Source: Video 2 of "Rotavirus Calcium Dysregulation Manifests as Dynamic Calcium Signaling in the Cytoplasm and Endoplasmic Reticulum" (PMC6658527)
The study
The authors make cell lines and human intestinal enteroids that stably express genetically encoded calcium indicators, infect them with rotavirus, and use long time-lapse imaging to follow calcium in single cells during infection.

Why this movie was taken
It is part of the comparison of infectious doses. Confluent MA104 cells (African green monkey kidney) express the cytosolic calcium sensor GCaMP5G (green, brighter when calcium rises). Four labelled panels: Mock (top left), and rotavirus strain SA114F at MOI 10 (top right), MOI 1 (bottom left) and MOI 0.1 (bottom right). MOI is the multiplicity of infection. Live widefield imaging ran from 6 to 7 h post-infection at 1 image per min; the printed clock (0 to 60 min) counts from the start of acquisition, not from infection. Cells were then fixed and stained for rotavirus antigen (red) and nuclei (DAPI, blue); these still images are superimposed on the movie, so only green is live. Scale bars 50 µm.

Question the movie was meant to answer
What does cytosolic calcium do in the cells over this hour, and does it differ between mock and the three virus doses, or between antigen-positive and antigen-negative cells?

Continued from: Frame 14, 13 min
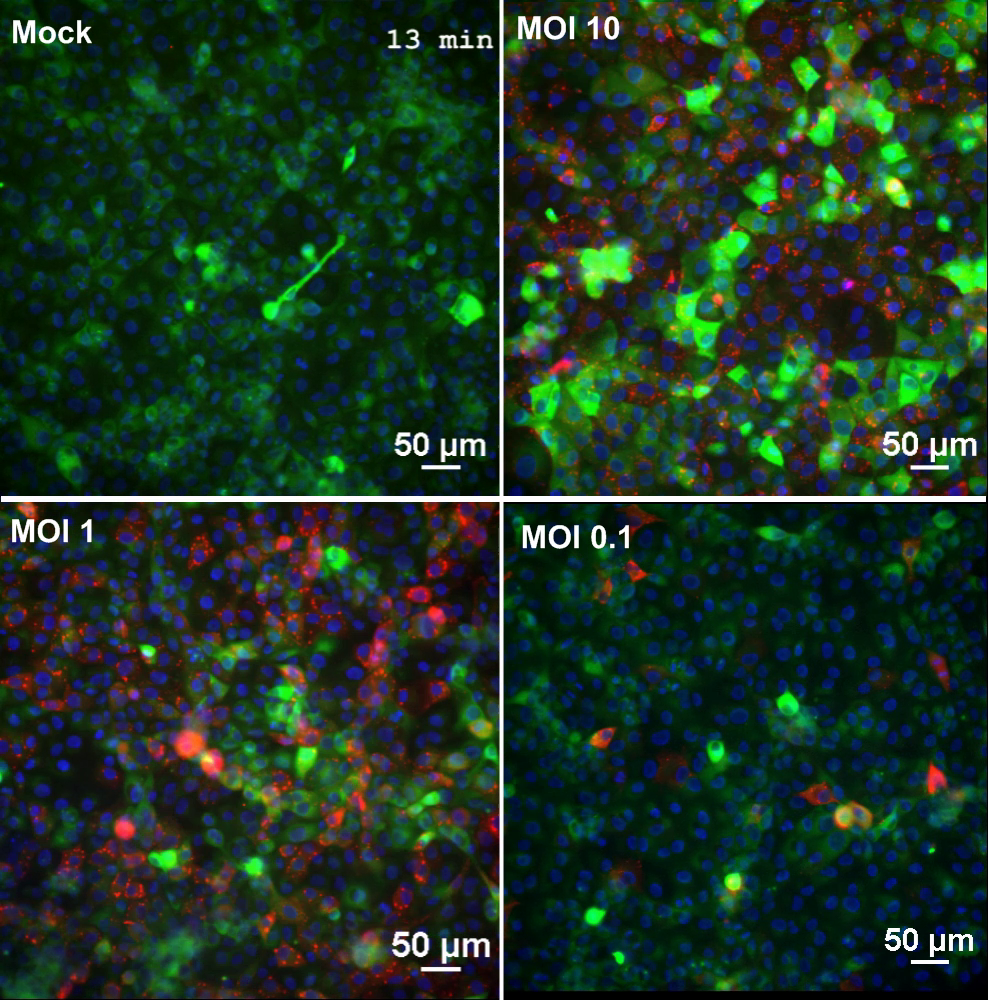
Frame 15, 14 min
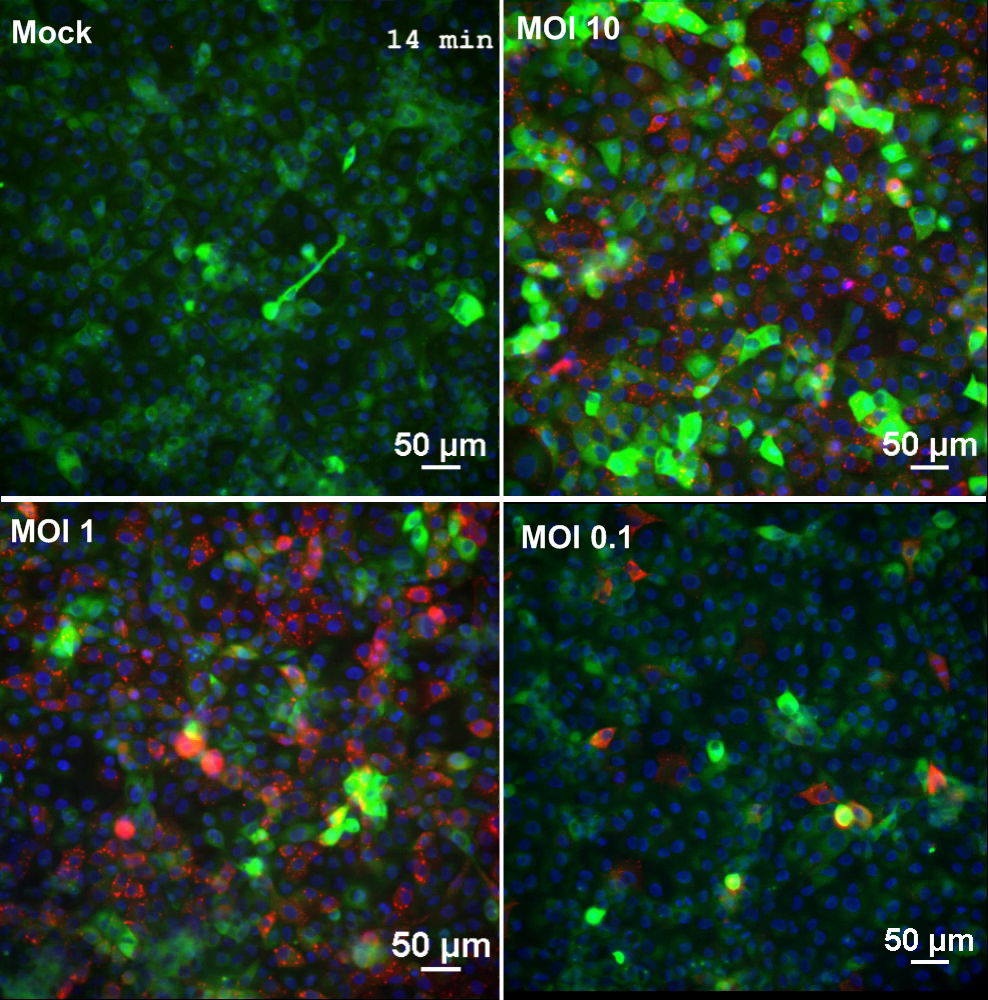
Infected cells are relaying activity to new neighbours while the cells that just fired recover. At MOI 10, the central chain, the bright left-hand cluster and the strongly antigen-positive cell all fall within a minute. Toward the lower right, broad triangular cells dim as cells just below them fire, the order expected if released nucleotide spreads a signal, although independent pulses could look the same. Other groups rise at the left edge, the top and the lower middle.

At MOI 1, the compact central group clears and a group to its lower right, where calcium had begun to rise weakly, fires strongly. Of the two cells left bright after the large group response, the one that joined the burst now dims, so it cleared more slowly than its neighbours; the other stays bright, as it has since 0 min.

At MOI 0.1, one cell of the antigen-positive pair rises sharply, so infected cells can fire again even when few cells are infected. The antigen-positive cell that fired at 12 min stays raised. Mock remains steady.

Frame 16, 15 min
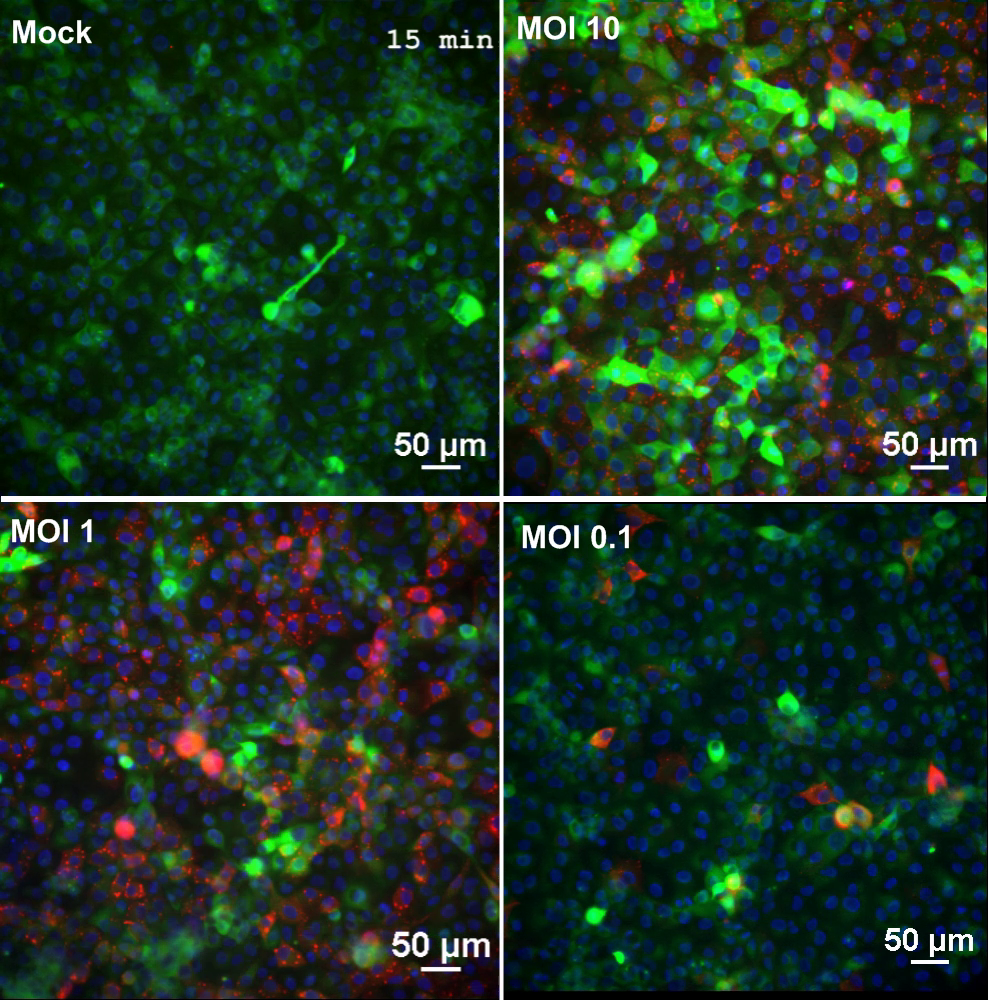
An infected cell appears to be activating its neighbours, shown most clearly where few cells are infected. At MOI 0.1, the antigen-positive cell that fired at 12 min stays raised, and adjoining cells with little antigen now brighten around it. This order fits release of a messenger such as ADP or ATP, although gap junctions or early infection in the neighbours remain possible. In the antigen-positive pair, the cell that rose sharply at 14 min is already falling, so infected cells can produce brief as well as prolonged rises.

At MOI 10, the left-edge, lower-middle and lower-right groups mostly clear within a minute. A long band of cells fires just above the lower-middle group, and another cluster rises left of centre, while the upper-right group stays high, by slow clearance or renewed firing.

At MOI 1, the strong group right of centre clears, while cells beside one already bright below it join in. Mock remains steady.

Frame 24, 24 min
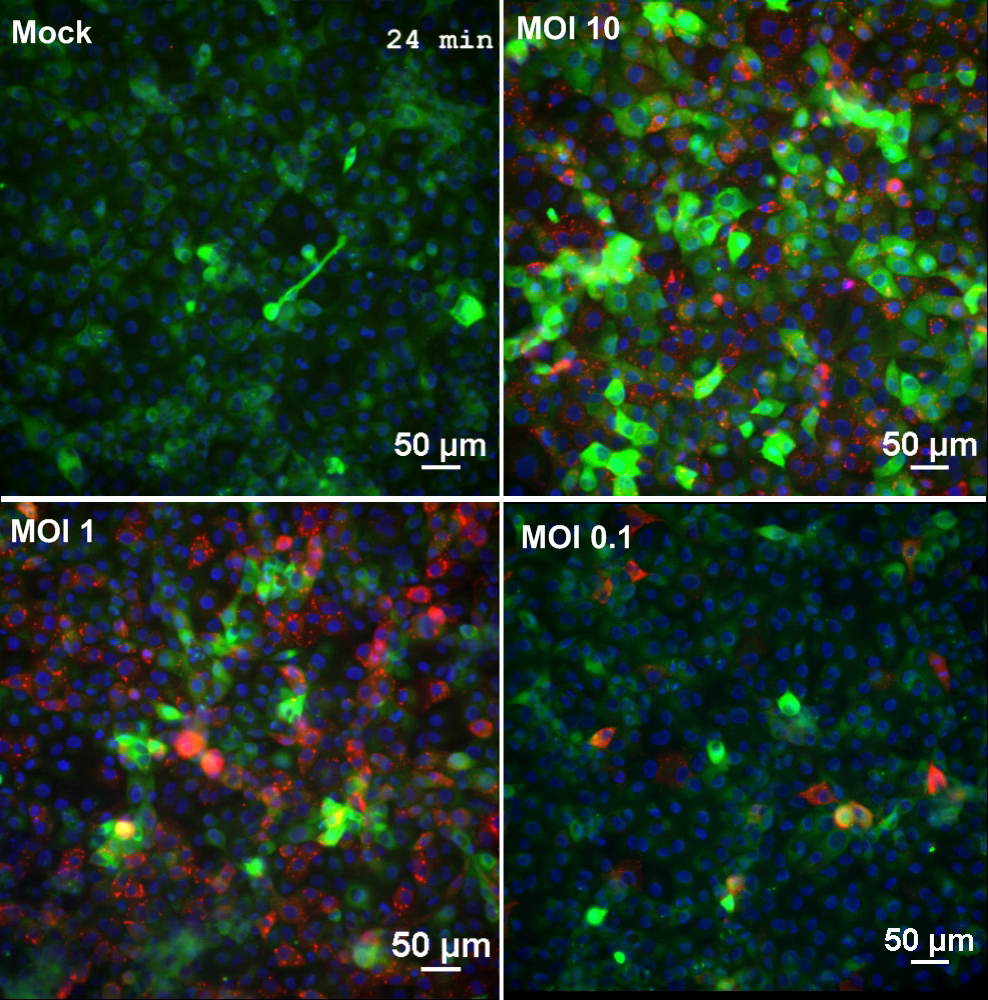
Infected cells are sending calcium waves into their neighbours, clearest where infection is sparse. At MOI 0.1, the rise around the antigen-positive cell that fired at 12 min spreads by 16 min to nearly 80 cells, almost all antigen-negative, reaching about 200 µm. It shrinks to about 100 µm at 17, as cells around a second, strongly antigen-positive cell fire, and is gone by 18. Nearby cells brighten again at 19. One cell of the antigen-positive pair fires with the wave at 16 and again at 22 with adjoining cells. Such outward spread makes early infection of every responder unlikely and favours a diffusible messenger; other work identifies ADP acting on P2Y1 receptors (PMC10790754), though gap junctions are not excluded here. The first infected cell falls to baseline by 22, yet one adjoining cell with little antigen, raised since 15, stays high through 24, so some responders lose calcium control.

At MOI 1, responders now encircle a rounded antigen-positive cell that is itself elevated, while other groups fire elsewhere.

At MOI 10, a broad upper band fires at 19 min and has largely cleared by the next image, at 22, then different groups rise, probably overlapping waves from many sources. The left-hand cluster dims and re-brightens twice, so it refires rather than merely clearing slowly. Mock shows no pulses.

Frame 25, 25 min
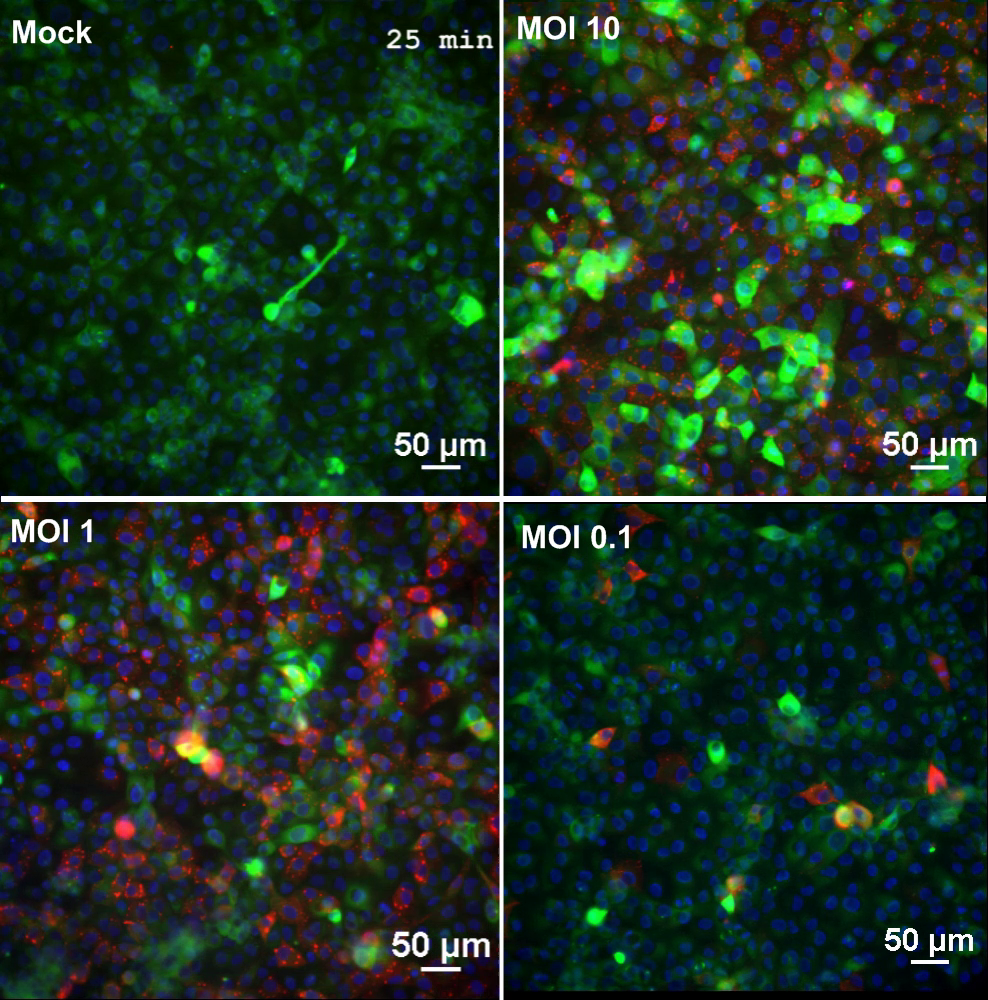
At MOI 1, an infected cell and its neighbours reset together, which supports linked signalling. The rounded antigen-positive cell and the responders encircling it at 24 min all fall close to baseline within a minute. These cells' pumps therefore still clear calcium quickly despite abundant viral protein, and the responders do not stay raised once that cell falls. Not every pulse fits an outward wave, however. A second rounded antigen-positive cell rises sharply only now, as the nearby group on one side fades, so it may be responding to a neighbour's signal or firing on its own viral leak. Two antigen-positive cells toward the right also fire, again linking transients directly to infected cells.

At MOI 10, the upper-right band, the central group and the lower-left cells mostly clear, while compact groups fire right of centre and below it. The left-hand cluster stays high.

MOI 0.1 is nearly quiet, so its waves are separated by rest. Mock remains steady.

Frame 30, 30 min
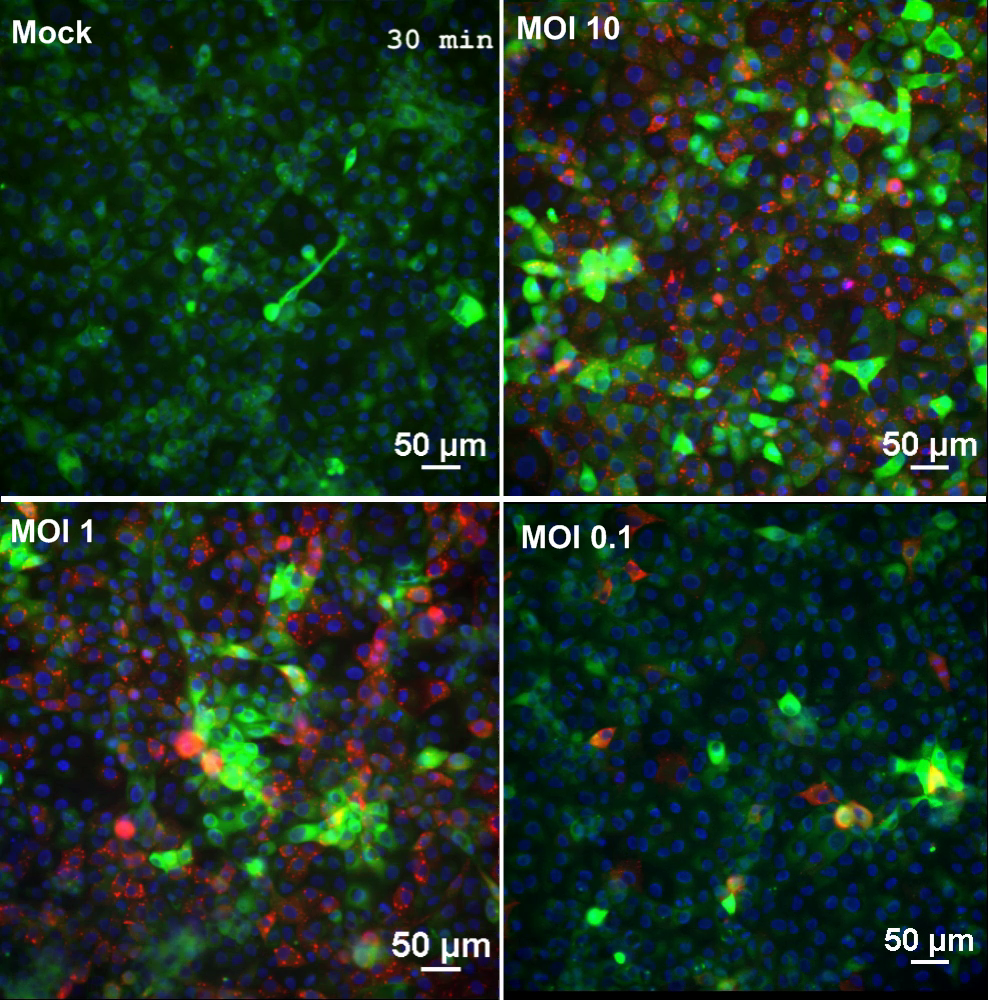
Infected cells are triggering their neighbours in discrete bursts separated by rest. At MOI 0.1, the monolayer stays almost silent through 29 min, apart from the neighbour still held high since 15. Within the next minute a strongly antigen-positive cell rises together with a ring of adjoining cells that mostly lack antigen. An infected cell at the centre of responders fits a released messenger such as ADP, although the shared onset cannot show that it fired first.

At MOI 1, small groups fire and clear before dozens of cells light up at 30 min, around the two rounded antigen-positive cells and toward the lower right. Part of the area that responded at 12 min joins in, and other parts had already refired at 22 and 27, so earlier responses did not exhaust these cells' stores. Of the two rounded cells, one is only modestly raised and the other stays low, so the source remains uncertain.

At MOI 10, groups keep alternating without rest: the left-hand cluster dims, then refires by 28 min, and a compact antigen-positive cell pulses with neighbours at 28 and resets by 30. Mock remains steady.

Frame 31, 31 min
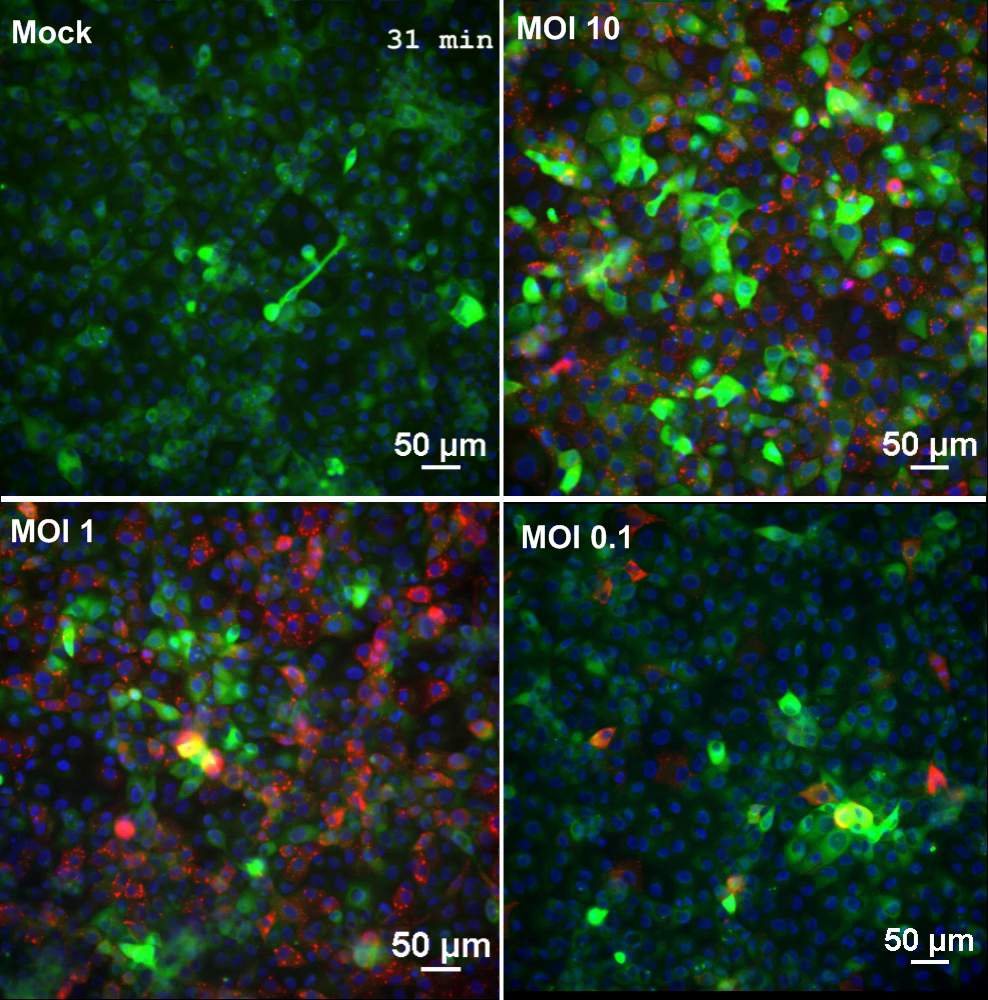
At MOI 0.1, one infected site resets as another fires, so separate infected cells are acting as separate sources. The strongly antigen-positive cell and its ring of responders fall close to baseline within a minute. Roughly 120 µm away, both cells of the antigen-positive pair rise together, with adjoining, mostly antigen-negative cells firing strongly and a wider set weakly, about 40 cells in all out to some 170 µm. The first burst could have triggered the second through a released messenger such as ADP, but one cell of the pair has fired before on its own schedule, so coincidence is equally possible.

At MOI 1, the dozens of cells that fired at 30 min clear together, yet one rounded antigen-positive cell beside them rises sharply only now. That order argues against this cell having started the burst; it probably responded late or fired on its own viral leak. Smaller groups rise toward the upper left and at the bottom.

At MOI 10, the left-hand cluster and upper-right band mostly clear while a chain of central cells fires, so the alternation continues. Mock remains steady.

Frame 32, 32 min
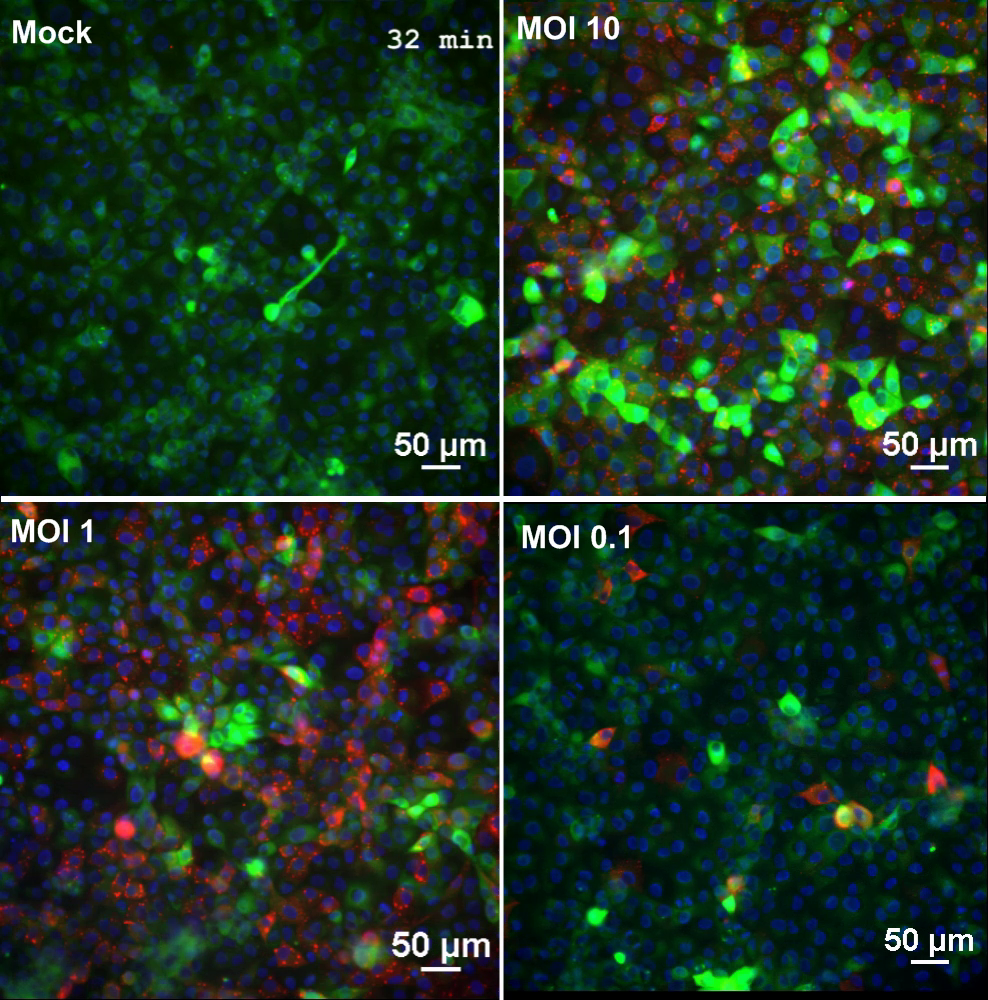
Neighbours that fired two minutes ago are firing again at MOI 1, so recruited cells recover very quickly. The rounded antigen-positive cell that rose at 31 min falls sharply by 32, just as a compact group beside it, mostly without strong antigen, fires. That order would fit the infected cell as sender, but most of this group already fired in the burst at 30 min, before the rounded cell rose, and one of its cells was bright at 31. The two may therefore be answering each other or a third source. An elongated antigen-positive cell nearby and a group toward the right also fire, while the bottom group clears.

At MOI 0.1, the antigen-positive pair's neighbours drop close to baseline within a minute, while one cell of the pair stays modestly raised, suggesting slower recovery in that infected cell. A group without obvious antigen fires at the lower edge; its source may lie outside the field.

At MOI 10, the central chain and upper-left cells clear as groups across the lower half and an arc of cells at the upper right rise, so many cells remain able to refill and fire. Mock remains steady.

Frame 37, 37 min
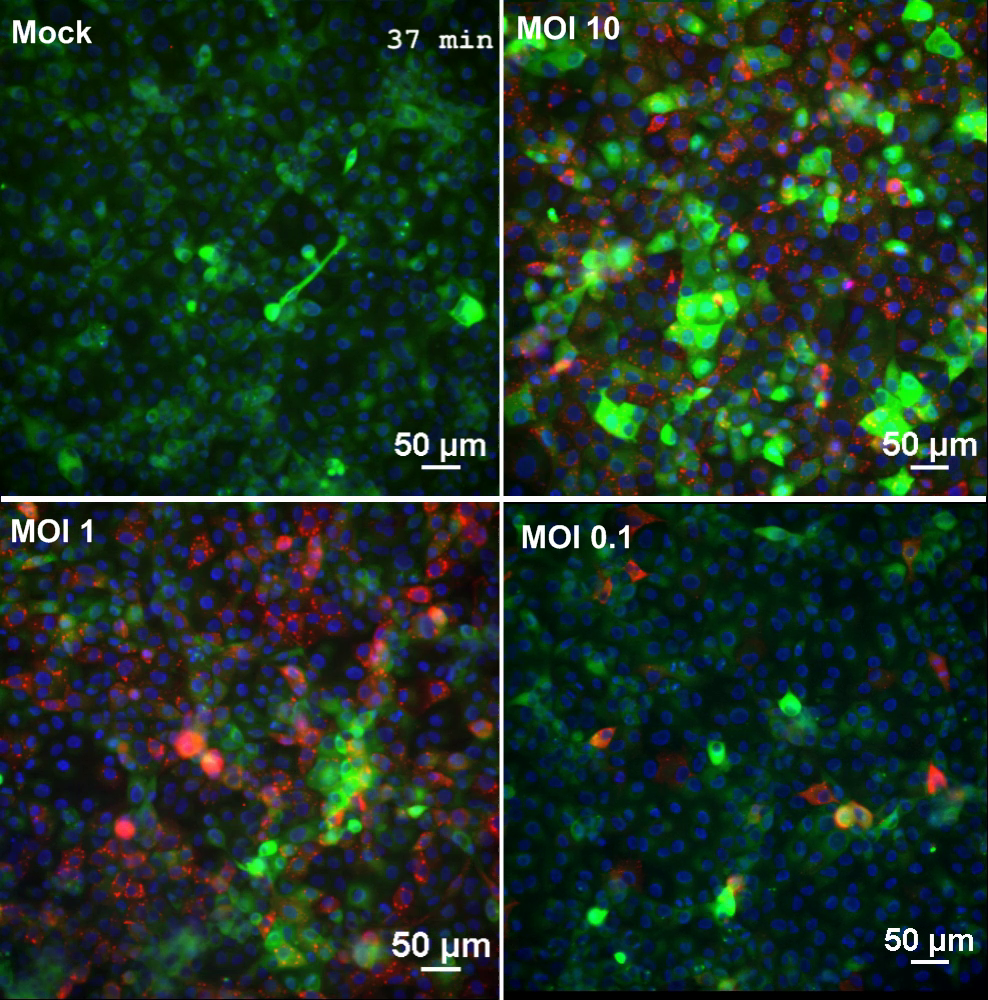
Infected cells are refilling fast enough for the same neighbourhoods to fire repeatedly. At MOI 10, the lower-left cluster is bright at 32 min, fades, partly refires at 34, fades again, then fires as a larger group at 36 and mostly clears by 37. The changing membership suggests that cells recover at different rates or receive different local signals. One image per minute may miss still faster pulses. A central group fires together at 37, while the lower-right group returns after about three minutes of rest.

At MOI 1, a group right of centre with mixed antigen fires at 34 min, clears, and fires again at 37. Cells near the two rounded antigen-positive cells also refire at 36, four minutes after their last burst.

At MOI 0.1, the lower-edge group clears by 33 and one cell of the antigen-positive pair fades gradually. The neighbour that has stayed high since 15 min remains so, and a cell touching both it and its antigen-positive neighbour flashes at 37, without a wider wave. Mock remains steady.

